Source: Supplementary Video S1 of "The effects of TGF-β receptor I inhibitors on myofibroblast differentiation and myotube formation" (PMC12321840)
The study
The authors test three small-molecule TGF-β receptor I inhibitors on human gingival fibroblasts treated with TGF-β1 and, separately, on C2C12 mouse myoblasts, which can fuse into multinucleated myotubes.

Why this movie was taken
It documents the live state of the C2C12 culture model. Myoblasts were kept in differentiation medium (DMEM with 2% horse serum) for 6 days to induce myotube formation; in the study's assays they were grown on Matrigel-coated plastic. No inhibitor is mentioned for this movie, so the culture is probably untreated, but this is not stated. It is a single field that looks like transmitted light, with no fluorescent marker apparent, so colours do not report any molecule. Black bars at the sides are outside the image. No clock, scale bar or labels are visible in the frames supplied; frame interval, duration and magnification are not given. No individual structure is labelled.

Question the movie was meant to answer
What is the appearance and behaviour of the cells in this culture after 6 days in differentiation medium?

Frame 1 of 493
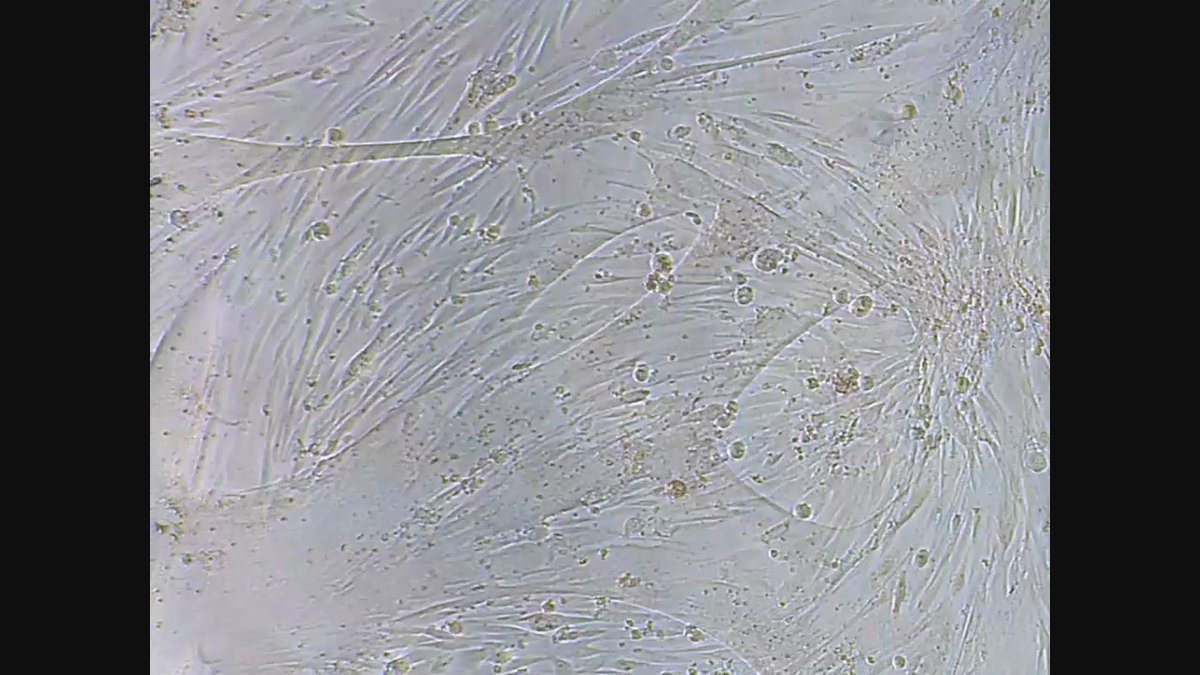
C2C12 myoblasts are muscle precursors that, once serum growth factors are reduced, can leave the cell cycle under MyoD and myogenin, align, and fuse through Myomaker and Myomerger into multinucleated myotubes. The myotubes then build sarcomeres and the calcium-release machinery that couples membrane excitation to contraction, and in other C2C12 cultures some twitch spontaneously at about this age. TGF-β signalling through receptor I and Smad2/3 restrains this programme, which is why the study tests receptor inhibitors on it. This movie instead asks what the culture looks like and does after six days, probably without inhibitor.

The culture is well into differentiation but mixed. Slender cells have packed into locally parallel arrays that change direction across the sheet and converge on a dense focus, an alignment that favours end-to-end fusion. Among them, a much longer, thicker process with tapering, branched ends in the upper part of the field is probably a myotube, and several long, curved edges may belong to others, although nuclei are not resolved well enough to prove fusion. Many thin cells probably remain unfused. Round, refractile cells and granules on the sheet are probably dying or loosely attached cells and their remains. Whether any myotube contracts cannot be judged from one frame.

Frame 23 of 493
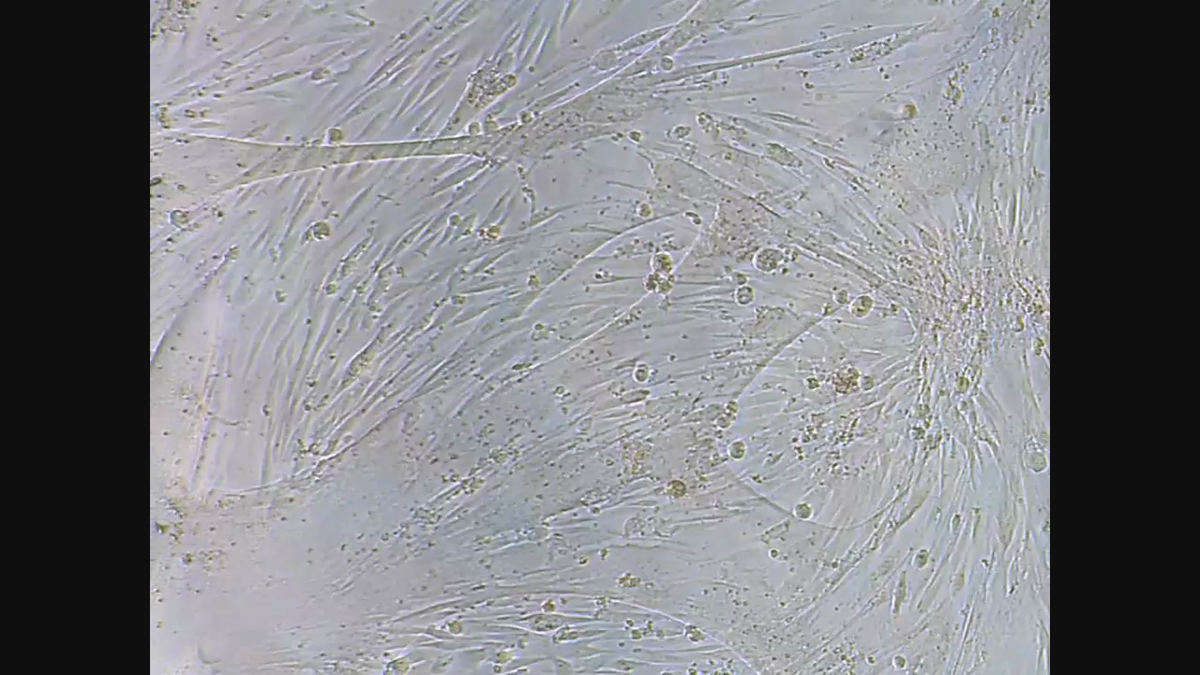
The culture is already contracting: two brief pulls run through it in this interval, starting near frames 2 and 15, and each relaxes. The granule-rich fan at the branched end of the probable myotube draws inward, so the junction and the small round cells on it slide toward the fan by about a twentieth of a round cell's width and then slip back. A granular patch in the central sheet and another just above the dense focus draw inward at nearly the same moments. Stage drift would move everything alike, but many slender cells and the focus itself stay put.

A quick pull that returns to the same position points to myotubes with working contractile machinery, probably triggered by calcium release, although nothing here reports calcium. In other C2C12 cultures a few myotubes contract without stimulation by day 5 (PMC3534077).

No crawling or fusion is visible, which may simply need longer. Most round cells either ride with the sheet beneath them or stay in place, so they are probably stuck to it.

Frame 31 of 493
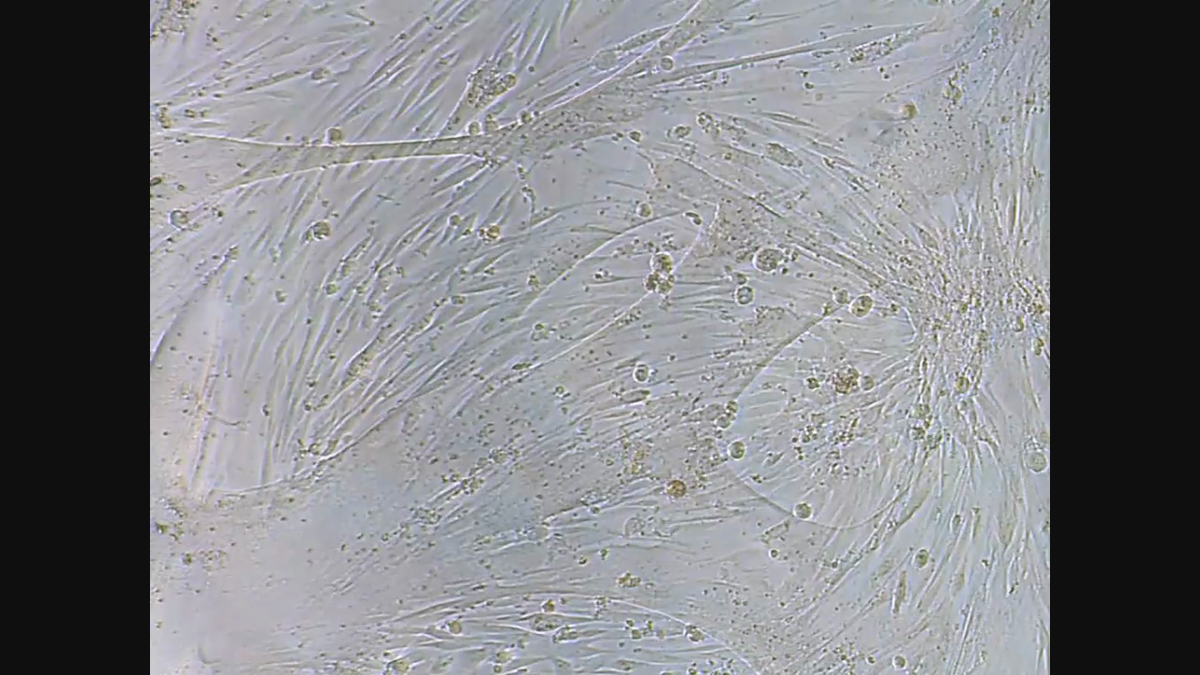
The contractile tissue gives one complete beat in this short interval. It starts near frame 24, shortens within a frame or two, holds for about four frames and has largely relaxed by frame 31. The junction between the probable myotube and its fan moves toward the fan together with the small round cells attached there, and the central granular patch and the patch above the dense focus pull in step with it.

A fast rise and slower return is the usual shape of a muscle twitch, in which myosin pulls as soon as calcium rises and lets go as calcium is pumped back into the sarcoplasmic reticulum. That mechanism is known from other muscle and is not measured here. The slender cells in the far upper part of the sheet do not move, so force is passed only to neighbours attached to the contracting regions, not to the whole sheet. No migration or fusion is visible.

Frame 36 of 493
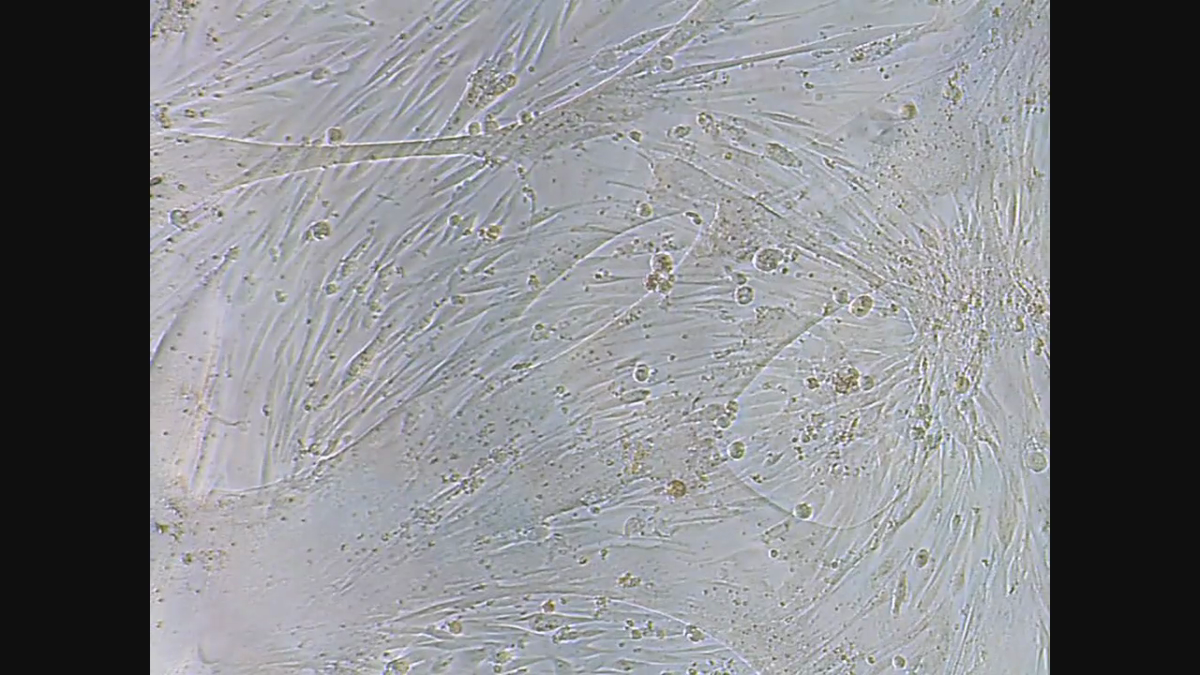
The contractile tissue finishes relaxing and rests between beats. Over these five frames the fan, the central granular patch and the patch above the dense focus slide the last small distance outward, and no new pull begins. The branch point of the probable myotube and the small round cells on its edge return with the fan.

The return needs no active lengthening: stretched attachments and neighbouring cells can pull the tissue back once myosin releases, which is probably what happens here. The tissue settles at about the same resting place as before the last beats, so adhesion to the substrate and between cells seems to hold while the contractile parts cycle. No migration or fusion is visible.

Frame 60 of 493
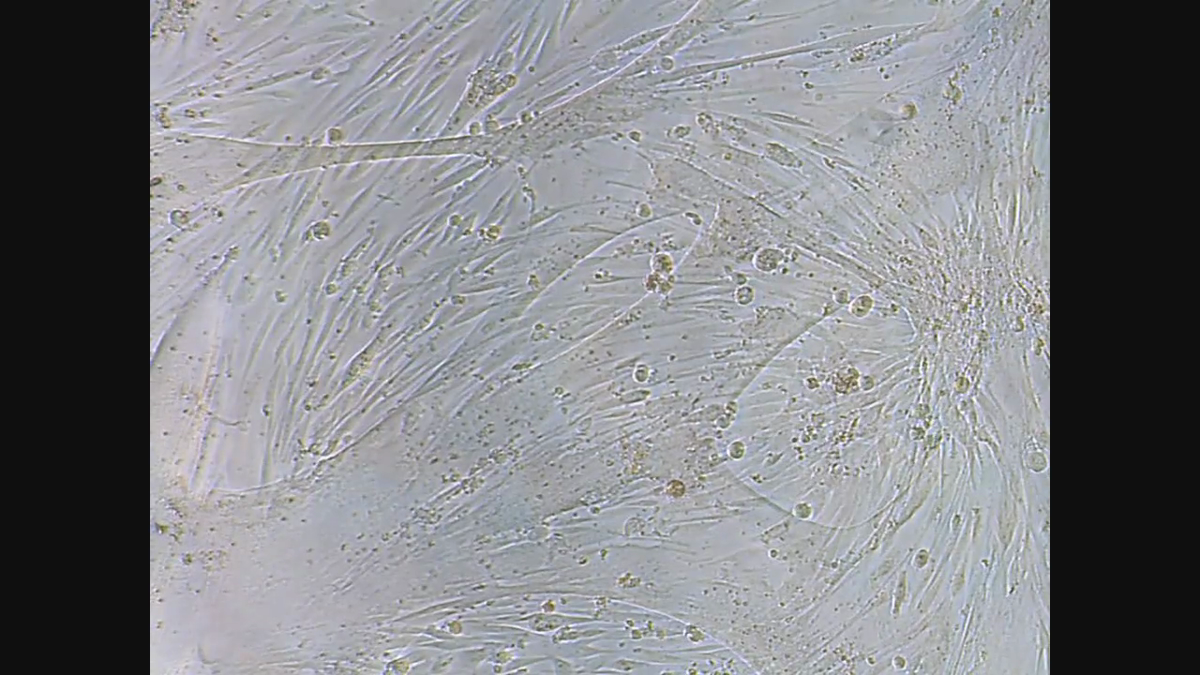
The contractile tissue beats three times, starting near frames 38, 52 and 60, and frame 60 catches the third pull while it is still developing. The fan, the central granular patch and the patch above the dense focus again start together to within a few frames, although the gaps between beats are uneven. Rhythmic, self-ended pulls in three places suggest a shared trigger, such as an action potential spreading through one branched myotube or through coupled ones.

The dense focus takes almost no part. The slender cells converging there, the paired round cells and the granular clump beside it barely move, even though the patch just above shortens strongly. The crowded core may be unfused or too immature to contract, or it may be held firmly to the substrate; stillness cannot separate these. The round cells near it show no new blebbing, and no migration or fusion is visible.

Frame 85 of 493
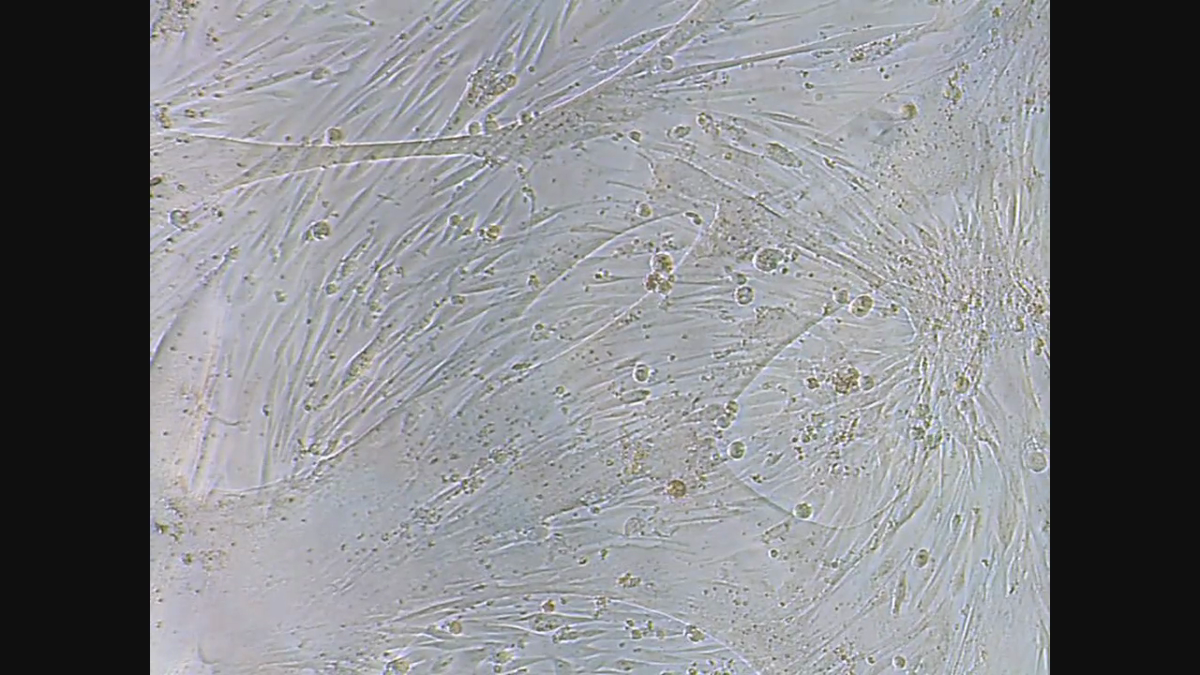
The contractile tissue keeps beating: the pull that was developing at frame 60 completes, and two more follow, starting near frames 69 and 79. Frame 85 falls in the relaxation after the last of them. These beats come about ten frames apart, closer than some earlier ones, so the rhythm is not a fixed metronome. An irregular pace with beats of similar form is what spontaneous firing would give, rather than steady vibration of the stage.

Near the dense focus, the curved edge that ends beside two round cells seems to border the beating territory. The edge farther from that end, near the central granular patch, is tugged with each beat, while the paired cells and the granular clump inside the curve stay almost still. The large, vacuole-filled round cell and its neighbours keep their outlines, with no new blebs; if any are dying, it is too slow to show here. No migration or fusion is visible.

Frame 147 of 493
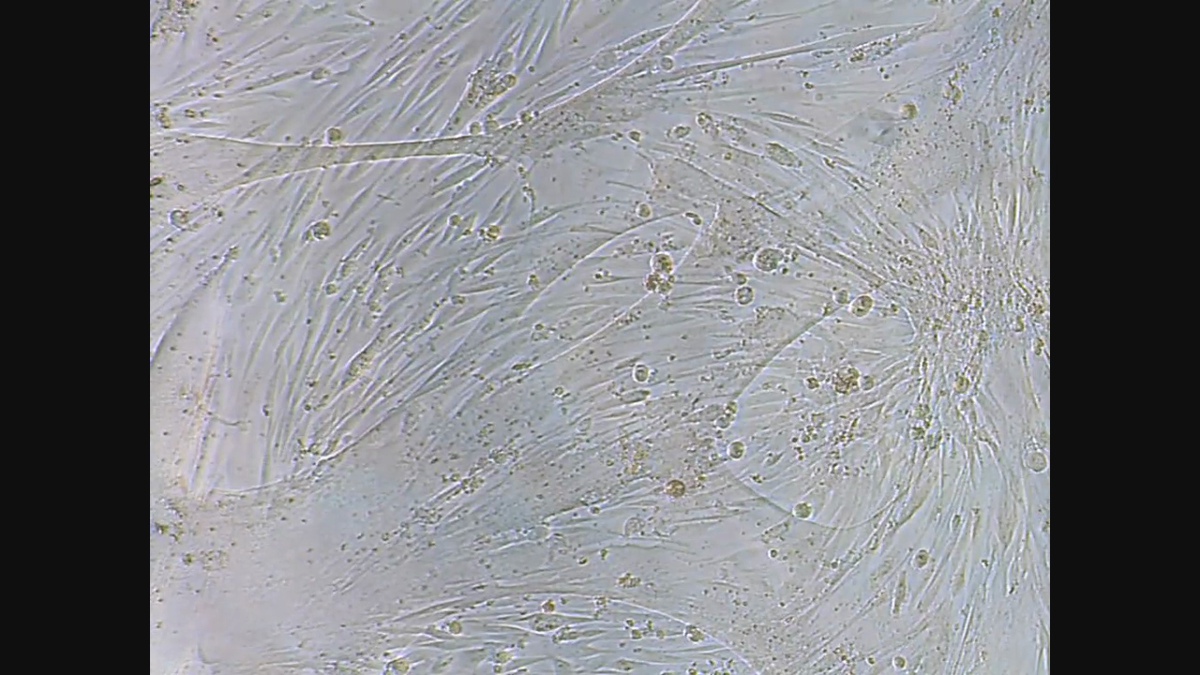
The contractile tissue beats five times in this longer interval, starting near frames 90, 106, 115, 130 and 143, and it is close to full shortening at frame 147. The fan, the central granular patch and the patch above the dense focus fire together each time, so no region drops out or drifts away from the others.

The long curved edges in the central sheet show how the force spreads. The lower edge and the cluster of round cells touching it are dragged by about a third of the distance that the fan junction moves, whereas the slender cells between the two edges hardly shift. Those round cells therefore report pulling from nearby tissue rather than moving on their own.

Each pull is followed by return to nearly the same place, which argues against slow contracture or peeling: the attachments hold under repeated load. No migration or fusion is visible.

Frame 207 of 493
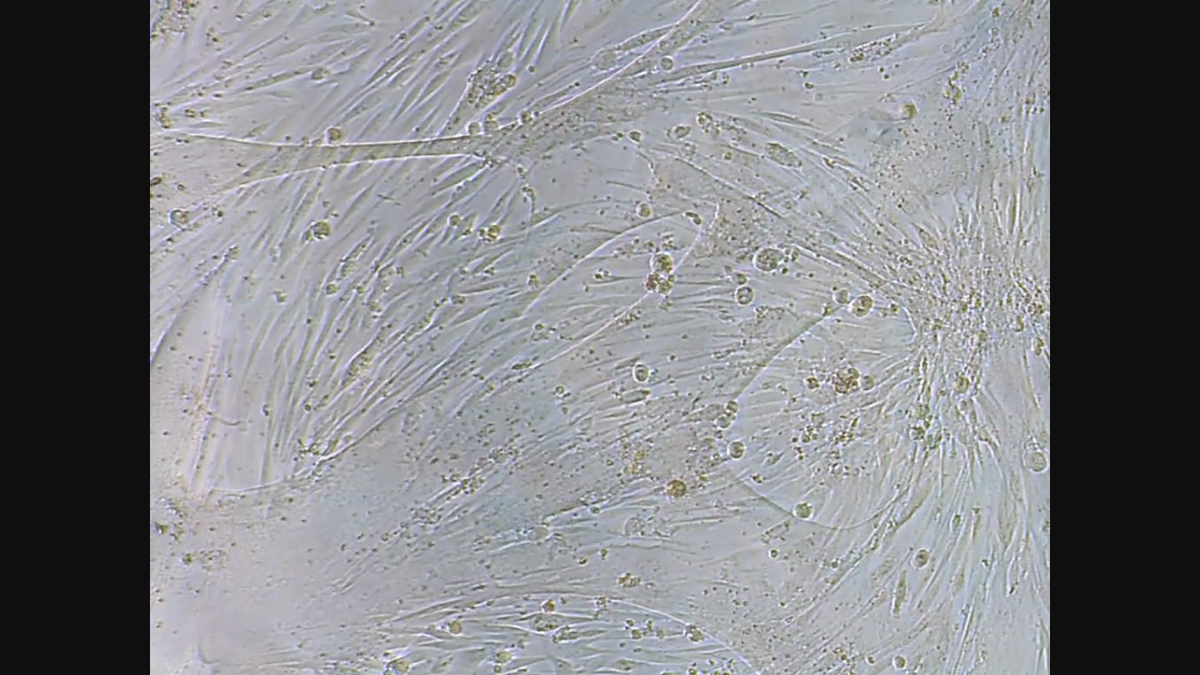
The contractile tissue relaxes from the shortened state at frame 147 and beats four more times, near frames 158, 169, 179 and 200. Before the last beat it rests for about twenty frames, the longest pause so far, and the pull that follows is slightly larger, most clearly above the dense focus. A longer rest could let calcium stores refill or release sites recover, but one such pause cannot establish that.

The long curved edge beside the focus is better read as a boundary than as a thin myotube. It runs from the paired round cells past another cluster and continues as a fine arc below the granular clump, and it separates two behaviours: the granular tissue outside is pulled with every beat, while the radially arranged cells inside do not move. It is probably the margin of the contracting sheet or of an overlapping layer, though no membrane stain confirms this.

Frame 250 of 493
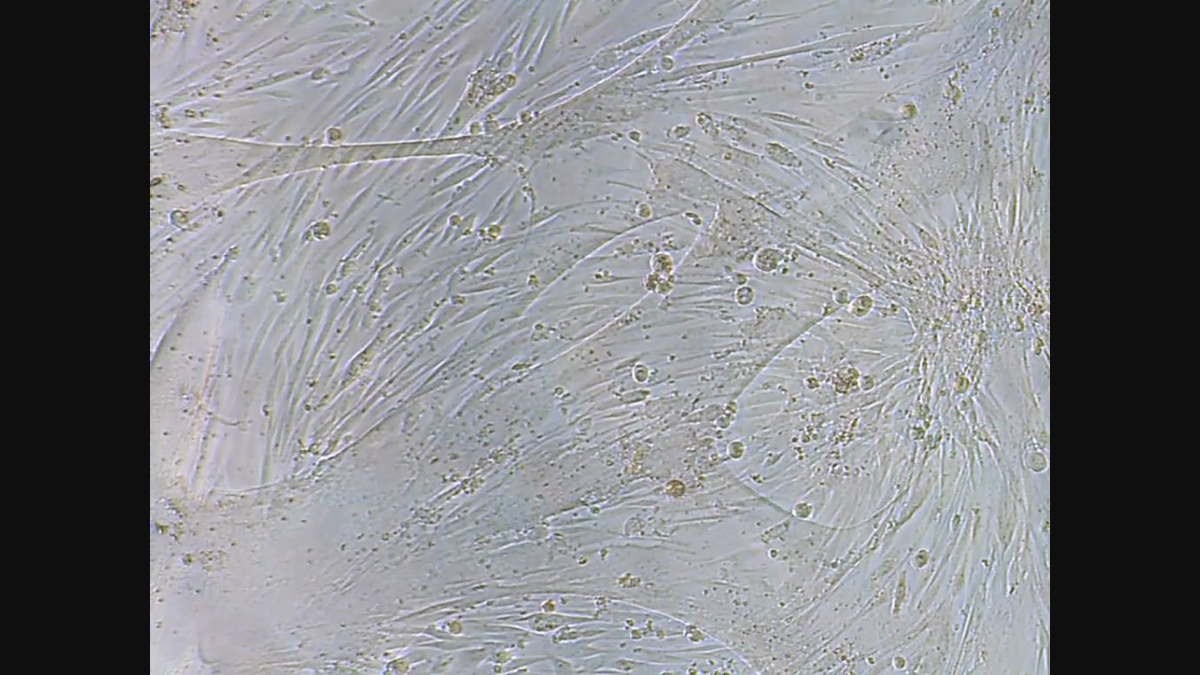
The contractile tissue beats four times, near frames 212, 226, 236 and 248, and frame 250 catches it fully shortened. The fan and both granular patches stay synchronous. Nearly simultaneous firing has been recorded from cultured rat myotubes, where it could come from branches of one cell or from electrically coupled myotubes (PMC5095645); the same two explanations fit here.

The two long curved edges in the central sheet run roughly side by side and could look like opposite borders of one broad, flat myotube. Their motion does not favour that: the lower edge is pulled toward the granular territory beyond it, parts of the upper edge move less evenly, and the slender cells between them hardly shift. The edges may instead be margins of a thin contractile layer with unfused cells between. Myotubes still cannot be counted without a myosin heavy chain stain and labelled nuclei.

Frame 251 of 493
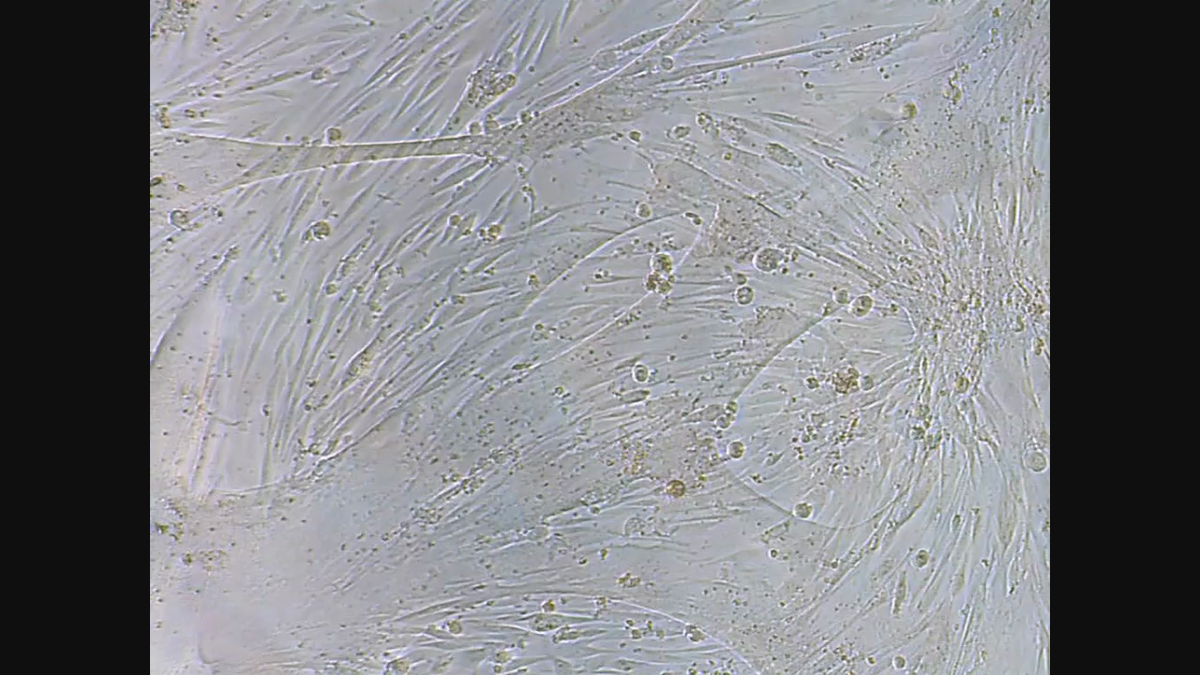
The contractile tissue is at the end of its shortened phase and has probably just begun to relax. In this single frame step the fan and the granular patches slip slightly outward from the position they held at frame 250, while the slender cells away from them stay in place. The step is small, and fine texture sharpens across the whole field at the same moment, probably from video encoding, so the exact amount is uncertain.

One step cannot show a beat, but these frames do not record a resting culture: both fall within the pull that began near frame 248. No migration or fusion is visible, and none would be expected in one step.

